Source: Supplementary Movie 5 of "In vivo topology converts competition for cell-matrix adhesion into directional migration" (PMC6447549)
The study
The authors use cephalic neural crest cells of Xenopus laevis, in culture and in embryos, to ask how migrating cells integrate two secreted signals, Sdf1 and Semaphorin 3A (Sema3A), when adhering to extracellular matrix.

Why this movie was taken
It is a stripe assay. Neural crest explants are cultured on a Fibronectin stripe next to a Fibronectin plus Sema3A stripe. Red lines mark the border; the side labelled "sema3A stripe" is above the line. Top row (two panels): no bead. Middle row (two panels): a bead soaked in PBS (control) was placed in the Sema3A stripe. Bottom row (three panels): a bead soaked in Sdf1 was placed there instead. Images are greyscale; no fluorescent marker is mentioned. A title card and labels overlap the first frames, and the same sequence is played twice. Green asterisks are marks added by the authors. Frame interval, total duration, objective and scale are not given for this movie.

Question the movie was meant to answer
How do neural crest cells behave at the border of a Sema3A stripe with no bead, a PBS bead or an Sdf1 bead?

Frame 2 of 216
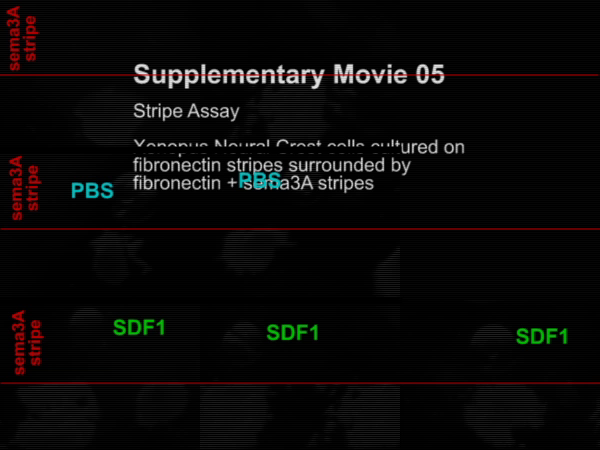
Cephalic neural crest cells are migratory embryonic cells that leave the neural folds, grip Fibronectin through integrins and crawl by pushing out actin-rich protrusions, collectively at first and then increasingly as dispersed cells. From other work, Sdf1 acts through the receptor Cxcr4, raising Rac1 activity and stabilising protrusions at the free edge of crest groups (PMC2913244), whereas Sema3A lowers Rac1 activity and blocks dispersion on Fibronectin (PMC8714065), helping to keep crest out of certain territories. The assay sets these inputs against each other: Fibronectin is present on both sides of the border, so avoidance of the far side would reflect Sema3A rather than lack of adhesive substrate. The bead then asks whether a local Sdf1 source can make that territory permissive, with PBS controlling for the bead itself.

At this point the crest appears confined to plain Fibronectin. The explants are already of mixed form: several are broad, irregular sheets, some ending flat at the border with loose pieces beside them, while others are smaller and rounder. In the Sdf1 row, faint rounded objects within the Sema3A stripe are probably the beads. The picture is still fading in beneath the title, so individual protrusions, and any early crossing, cannot yet be judged.

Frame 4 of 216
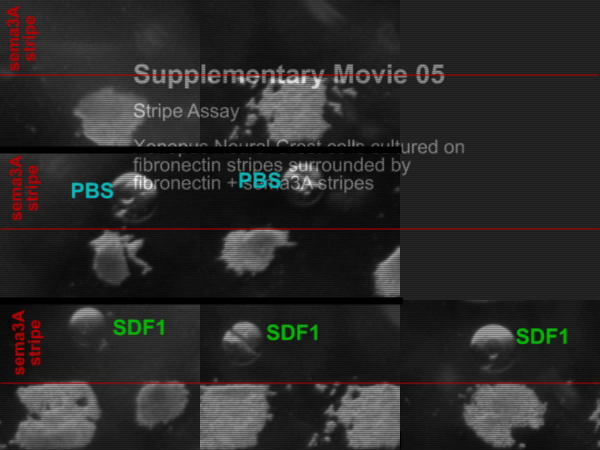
The crest has not visibly moved over these frames; the brightening is the picture fading in, but it now shows the starting state. The explants are already attached and spreading on plain Fibronectin, with ragged, spiky margins that are probably lamellipodia and leading cells. Several explants, notably the second no-bead one, have separate cells or small clusters beside them, so dispersal has begun.

Some explants meet the border with a flattened edge, while cells beside them scatter over Fibronectin. That would fit Sema3A weakening adhesion and protrusion at the boundary, although the initial placement of the explants could also contribute. The PBS and Sdf1 beads both sit inside the Sema3A stripe, across a gap from the crest. No clear invasion is visible in any condition, so any Sdf1 effect has yet to show itself.

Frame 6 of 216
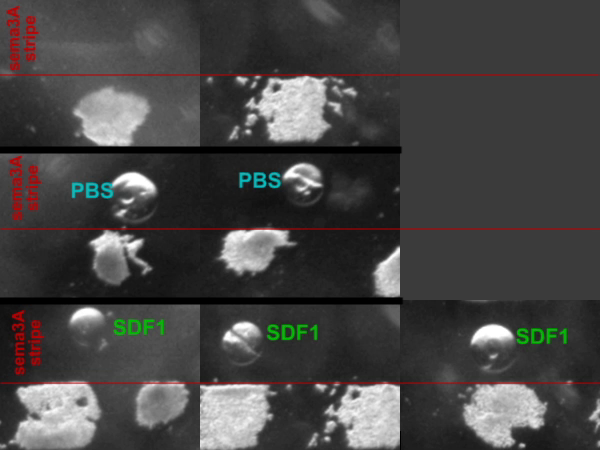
The neural crest has not measurably moved. Outlines and dispersed cells hold the same positions while the title clears, so this is still the starting state, possibly a held first image.

The clearer view shows explants at different stages of spreading. Several, such as the second no-bead explant and most of those in the Sdf1 row, are broad sheets with a cell-grained texture, while the first PBS explant has a smooth, probably thicker core with cells fanning out from its edge. The first no-bead explant does not reach the border, so its absence from the Sema3A stripe says nothing yet about avoidance. The straight edges of neighbouring explants at the line are better evidence. Faint specks at or just past the border in some panels could be protrusion tips or debris. The Sdf1-row explants include straight edges too, so any rescue by Sdf1 must come later.

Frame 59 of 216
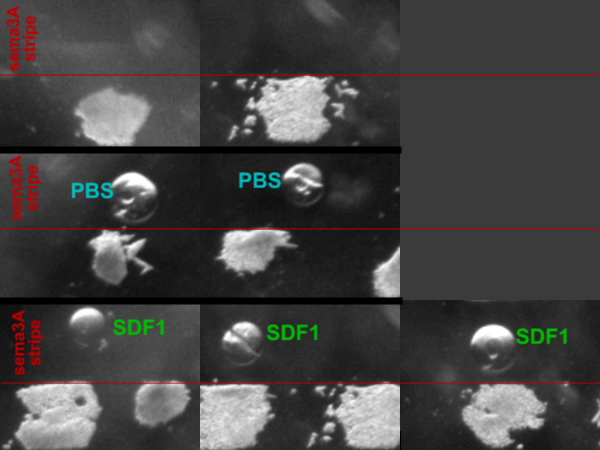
The neural crest cells take their first visible step here, remodelling within plain Fibronectin rather than entering the Sema3A stripe. The picture is held unchanged until just before this frame, so the long stillness is not a pause by the cells, and only one recorded step separates this view from the starting state. In that step, cells in the second no-bead explant narrow a gap near its upper corner and fill in its side. The branched cells beside the first PBS explant shift slightly. In the Sdf1 row, one sheet partly closes its gaps and the third explant opens a small cleft. This is probably ordinary crest behaviour, with protrusions spreading into free Fibronectin while cell-cell contacts break and re-form.

The explants that reach the border keep flat edges there in all conditions, and the Sdf1 explants show no advance toward their beads. One step is too short to test avoidance, so this is compatible with Sema3A inhibition but adds little evidence for it. Specks just past the line near the second no-bead and first PBS explants hold their places, which does not yet separate debris from slow cells.

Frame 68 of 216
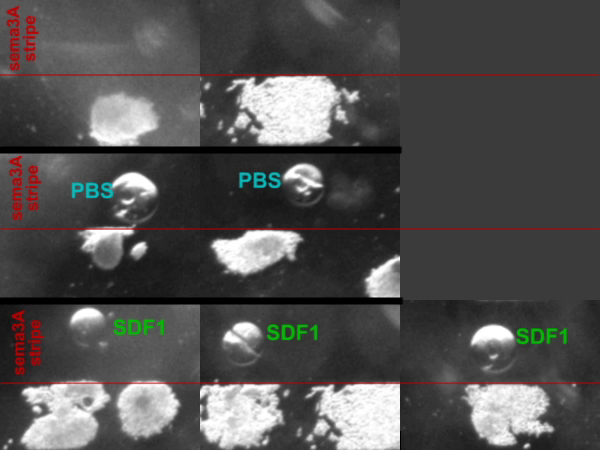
The crest cells are spreading and dispersing sideways over plain Fibronectin, and no clear crossing into the Sema3A stripe is visible in any condition. The second no-bead explant widens and loosens, its flank breaking into small groups while its upper edge stays flat on the border. The second PBS explant elongates along the border, and the first PBS explant has cells fanned out against it. Its branched neighbours retract their long processes and round up into a small separate group that then re-elongates, so protrusions are being rebuilt rather than adhesion lost.

In the Sdf1 row, the rounded explant broadens and shifts toward its neighbour, and the two sheets of the second panel spread toward each other as gaps open in one of them. Such loosening probably reflects weakening cell-cell contacts and contact inhibition, and it also occurs without a bead. Motile cells keep stopping at the line, which supports Sema3A inhibition, while Sdf1 has not yet visibly overridden it. The first no-bead explant drifts sideways below the border and remains uninformative.

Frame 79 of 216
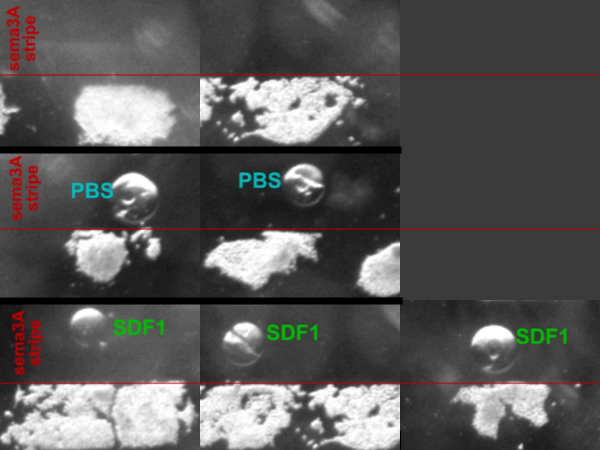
The crest sheets are loosening and re-forming contacts on plain Fibronectin, still without clear entry into Sema3A in any condition. The second no-bead explant and the Sdf1 sheets of the second panel open into networks, then partly close again, so this dispersal is reversible. Contact inhibition probably drives cells apart, while renewed adhesion and mutual attraction could draw them back. It happens with and without a bead, so it cannot be credited to Sdf1.

The first no-bead explant spreads markedly on both sides, so it is expanding rather than simply drifting. Its upper margin advances and flattens but remains short of the drawn border. The first PBS explant's compact core spreads, while its small neighbour extends to the border, then begins to fragment there.

In the first Sdf1 panel, the rounded explant spreads until only a narrow cleft separates it from its neighbour. The third explant splits deeply from its rear while keeping its edge at the border, which could be early attraction toward the bead, but ordinary dispersal explains it equally well.

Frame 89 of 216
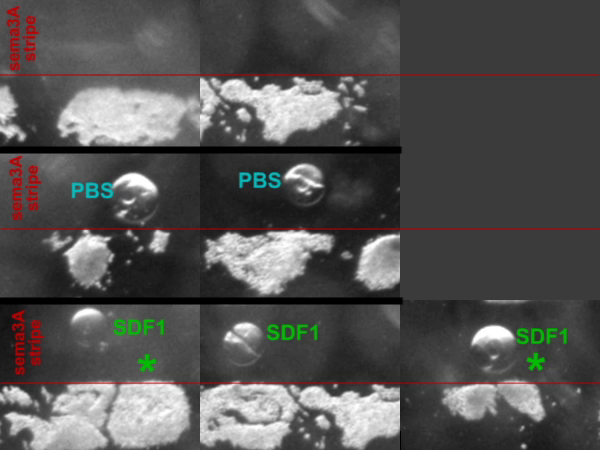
The Sdf1-facing crest is still essentially contained, with at most a first hint that the Sema3A border is giving way. In the first Sdf1 panel, the once-rounded explant, already a broad sheet, presses its upper margin against the line and bulges over it by only a sliver, no more than the brief overlaps this edge made earlier. In the third, the rear retracts toward the border, shortening the explant by about 30% as the cleft deepens into two lobes, while the front holds at the line. Rear retraction with a maintained front would fit movement toward the bead, but the second no-bead explant also draws in its footprint over this interval, so contraction or thickening of the sheet could explain it too. If this is attraction, Sdf1 could be sustaining Rac1-driven protrusion and adhesion at the front despite Sema3A. The authors' asterisks mark both places, and the second Sdf1 panel shows no crossing.

Control crest remains motile yet redirected: the second PBS explant widens along the border, the first PBS explant's core shifts sideways, and the second no-bead explant sheds clusters from its flank. The first no-bead explant also widens without its upper margin advancing further, so general motility alone does not yield entry.

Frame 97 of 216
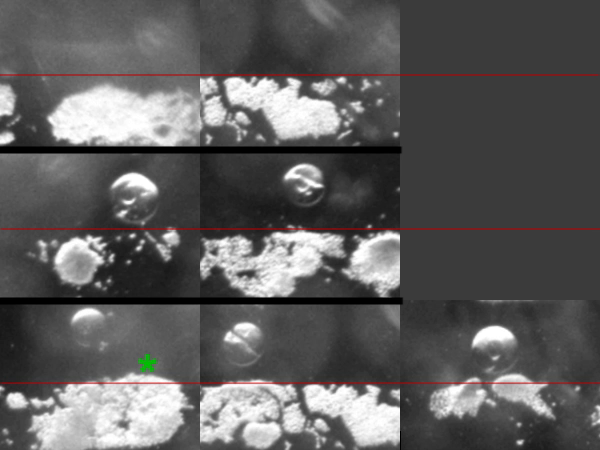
The Sdf1-exposed crest is now entering the Sema3A territory, turning the earlier hint into visible crossing by about frame 95. In the first Sdf1 panel, the once-rounded explant bows its front past the border as the cleft to its neighbour closes. The neighbour, which lies more directly beneath the bead, still stops near the line, so entry does not simply begin at the closest cells. In the third, both lobes push rounded fronts over the line toward the bead while their trailing cells stretch and loosen behind. The second panel's edge lies along the border with no more overlap than the second PBS explant shows, so it has not clearly crossed. Where crest does enter, Sdf1 is probably sustaining Rac1-driven protrusion and matrix adhesion against Sema3A.

Control crest stays active without comparable entry: the second PBS explant opens into a porous network but keeps its flat front, and the second no-bead explant breaks into clusters below the line. Beside the first PBS bead, the small group extends a thin process to the border and may just touch or overlap it, so inhibition is not necessarily absolute, but no cell mass follows.

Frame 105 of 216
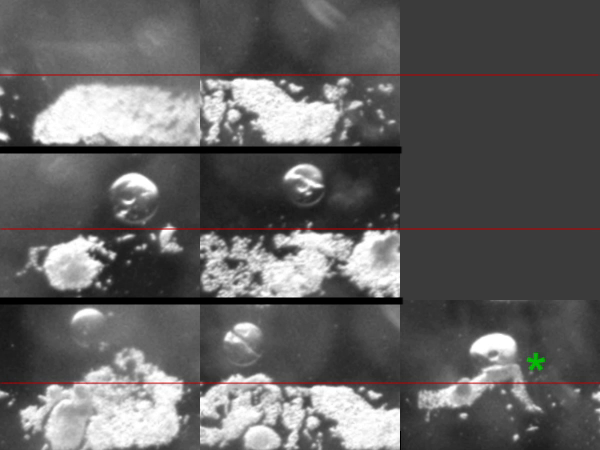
The Sdf1-exposed crest now invades the Sema3A stripe as cell groups, and its fronts advance toward the bead. In the third panel, the two lobes join at the front early in the interval and reach the bead's underside while both rears trail behind as legs. The bead then tilts and shifts slightly toward the crest, so the cells probably tug or roll it. In the first panel, a shallow bulge gives way late to a loose, lobed outgrowth angled toward the bead, while a smooth, thicker mass separates again at the rear. The second panel's bead-side edge makes a small but real crossing from about frame 101, nearest its bead. This orientation supports a local Sdf1 cue restoring protrusion and adhesion.

The second PBS explant disperses into a fine network, yet its front stops at the border, so loosening alone does not let a group in. Control overlap is limited to the small group near the first PBS bead and perhaps one or two single cells just past the line at the second. The first no-bead explant spreads sideways, still short of it.

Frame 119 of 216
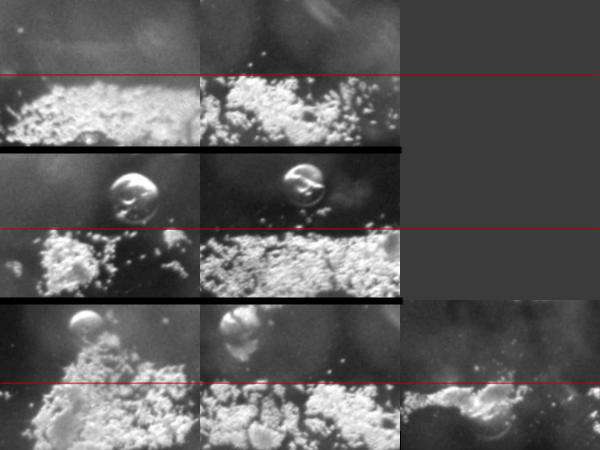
The Sdf1-exposed crest now reaches its beads and displaces them. In the first panel, the lobed outgrowth extends into a tapering column whose tip meets the bead, with a broader front following over the border. In the second, the crossing group stretches up to the bead, then breaks from its explant and stays attached as the bead tilts and moves farther from the border, by about half its diameter, so these cells push, roll or ride the bead rather than haul it home. In the third, the bead tips, then jumps back across the border within two or three recorded steps, more than its own diameter, and comes to rest overlapped by cells on plain Fibronectin. The jump is too abrupt for steady dragging, so the tugged bead probably rolled or came loose. The crest sheet lags: it still stands in Sema3A when the bead has gone, then withdraws gradually over about ten steps, leaving a few scattered cells. That order fits cells recoiling or following their moved source at least as well as renewed repulsion. In other work, crest pushes free beads and tracks moving Sdf1 beads while ignoring PBS ones (PMC2913244).

Control sheets spread and close gaps below the line, and both PBS beads stay still. Small clusters and isolated cells now enter Sema3A near the second PBS bead and in the second no-bead panel, so inhibition is leaky, although only Sdf1 draws in large groups.

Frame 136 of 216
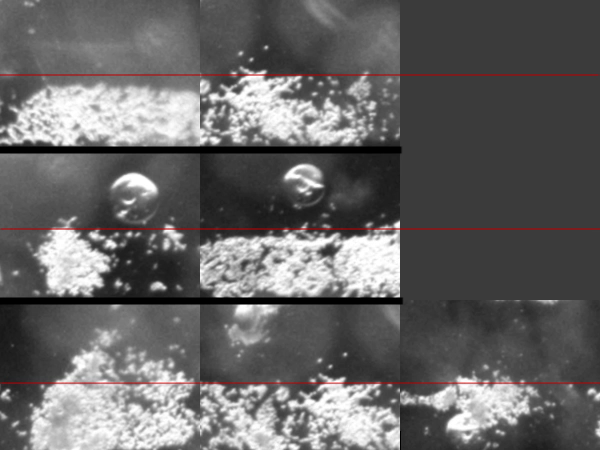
The Sdf1-exposed crest overruns its source in the first Sdf1 panel, and its cells then disperse within Sema3A territory. Once the column meets the bead, the sphere tips into a bright oval, much as the third bead did before it moved, and is then seen as a smaller bright body nearer the border that cells cover and spread from. Contact with the cells probably tipped or pulled the bead in, although it may simply have rolled. The invaders persist as a broad, loosening group, perhaps sustained by residual Sdf1.

In the second panel, the severed group fans out beneath its bead and sheds a few cells as the bead edges farther from the border. Loose cells and short chains also cross from the opposite sheet, well away from the bead. In the third, the displaced bead emerges from beneath the crest, and cells spread outward from it, some recrossing the line.

Control crest leaks further: loose cells and short chains cross in the second no-bead panel, single cells scatter past the second PBS explant's border, and a small branched tip crosses from the first PBS explant. Weakening cell contacts or fading Sema3A could contribute, so late crossings by loose cells are weak evidence for Sdf1, including those in the Sdf1 row far from a bead.

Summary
Neural crest cells pull themselves over Fibronectin with protrusions and integrin adhesions. From other work, Sema3A lowers Rac1 activity and blocks dispersion (PMC8714065), while Sdf1, through Cxcr4, supports Rac1-driven protrusion (PMC2913244). The movie shows behaviour, not these molecules, and gives no real time scale, so times are frame numbers. Frames 6-58 hold the first image, motion runs from frame 59, and frame 137 starts a replay.

The explants start attached and partly spread on plain Fibronectin. Through frame 79 they spread sideways, loosen and re-form contacts, yet keep flat edges at the border in nearly every panel, including beside Sdf1 beads. The first no-bead explant stops short of the line throughout.

Crest facing Sdf1 barely touches the border at frame 89, clearly crosses it in the first and third panels by frames 95-97, and in the second from about frame 101. By frame 119 cells reach the beads and displace them: the third bead jumps back onto plain Fibronectin and most of its crest withdraws after it, while the second moves farther into Sema3A with a severed group attached. The first panel's invaders remain in Sema3A, loosening, at frame 136. Control sheets stay below the line and PBS beads stay still, although small clusters and single cells leak across late.

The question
Without a bead or with a PBS bead, crest cells that reach the Sema3A border spread along it and mostly stop there. With an Sdf1 bead, groups cross and head for the bead. Frame 79 shows containment in every condition; frame 105 shows the contrast best, and frame 136 shows the late control leak.

The movie answers the behavioural question fairly clearly, since PBS beads lie about as close to the border yet draw in no large group. It answers only partly overall: there are two or three panels per condition, the second Sdf1 response is small, and bead movement confuses late positions. The companion Supplementary Movie 6, with Sdf1 beads held by silicone grease, also shows crest crossing, so bead movement is not required. Neither can show whether Sdf1 restores adhesion, protrusion or both.

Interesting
Crest cells displace Sdf1 beads once they touch them (frames 105-136), whereas PBS beads do not move. I am fairly sure of this, less sure of the force: the third bead moves too abruptly for steady pulling, and the second moves away from the border. The third panel's crest withdraws only after its bead has gone, as if following the source, and free Sdf1 beads are known to be pushed and tracked by crest (PMC2913244). Recoil is the alternative. Moving a bead deliberately, with traction-force imaging and myosin inhibition, would test this.

Sdf1-facing crest waits at the border until about frames 91-95, nearly halfway through the recorded sequence. Supplementary Movie 6 also shows crest moving along its own side before crossing, so the delay is not peculiar to loose beads. Sdf1 may need to accumulate, cells may need to become responsive, or Sema3A may fade. The delay is clear; its cause is a guess. Adding beads at different times, with labelled Sdf1 and Rac1 biosensors, would separate these.

Control leakage is mostly by loose cells and small clusters, and some also occurs in the Sdf1 row away from a bead, whereas Sdf1 first draws in masses. Elsewhere, crest groups follow Sdf1 far better than single cells do (PMC2913244), so mass entry may reflect collective chemotaxis and single-cell leakage a weakening or uneven stripe. I am moderately sure of the pattern, given few explants. Plating single cells and explants on fresh and aged stripes, with labelled Sema3A, would test it.

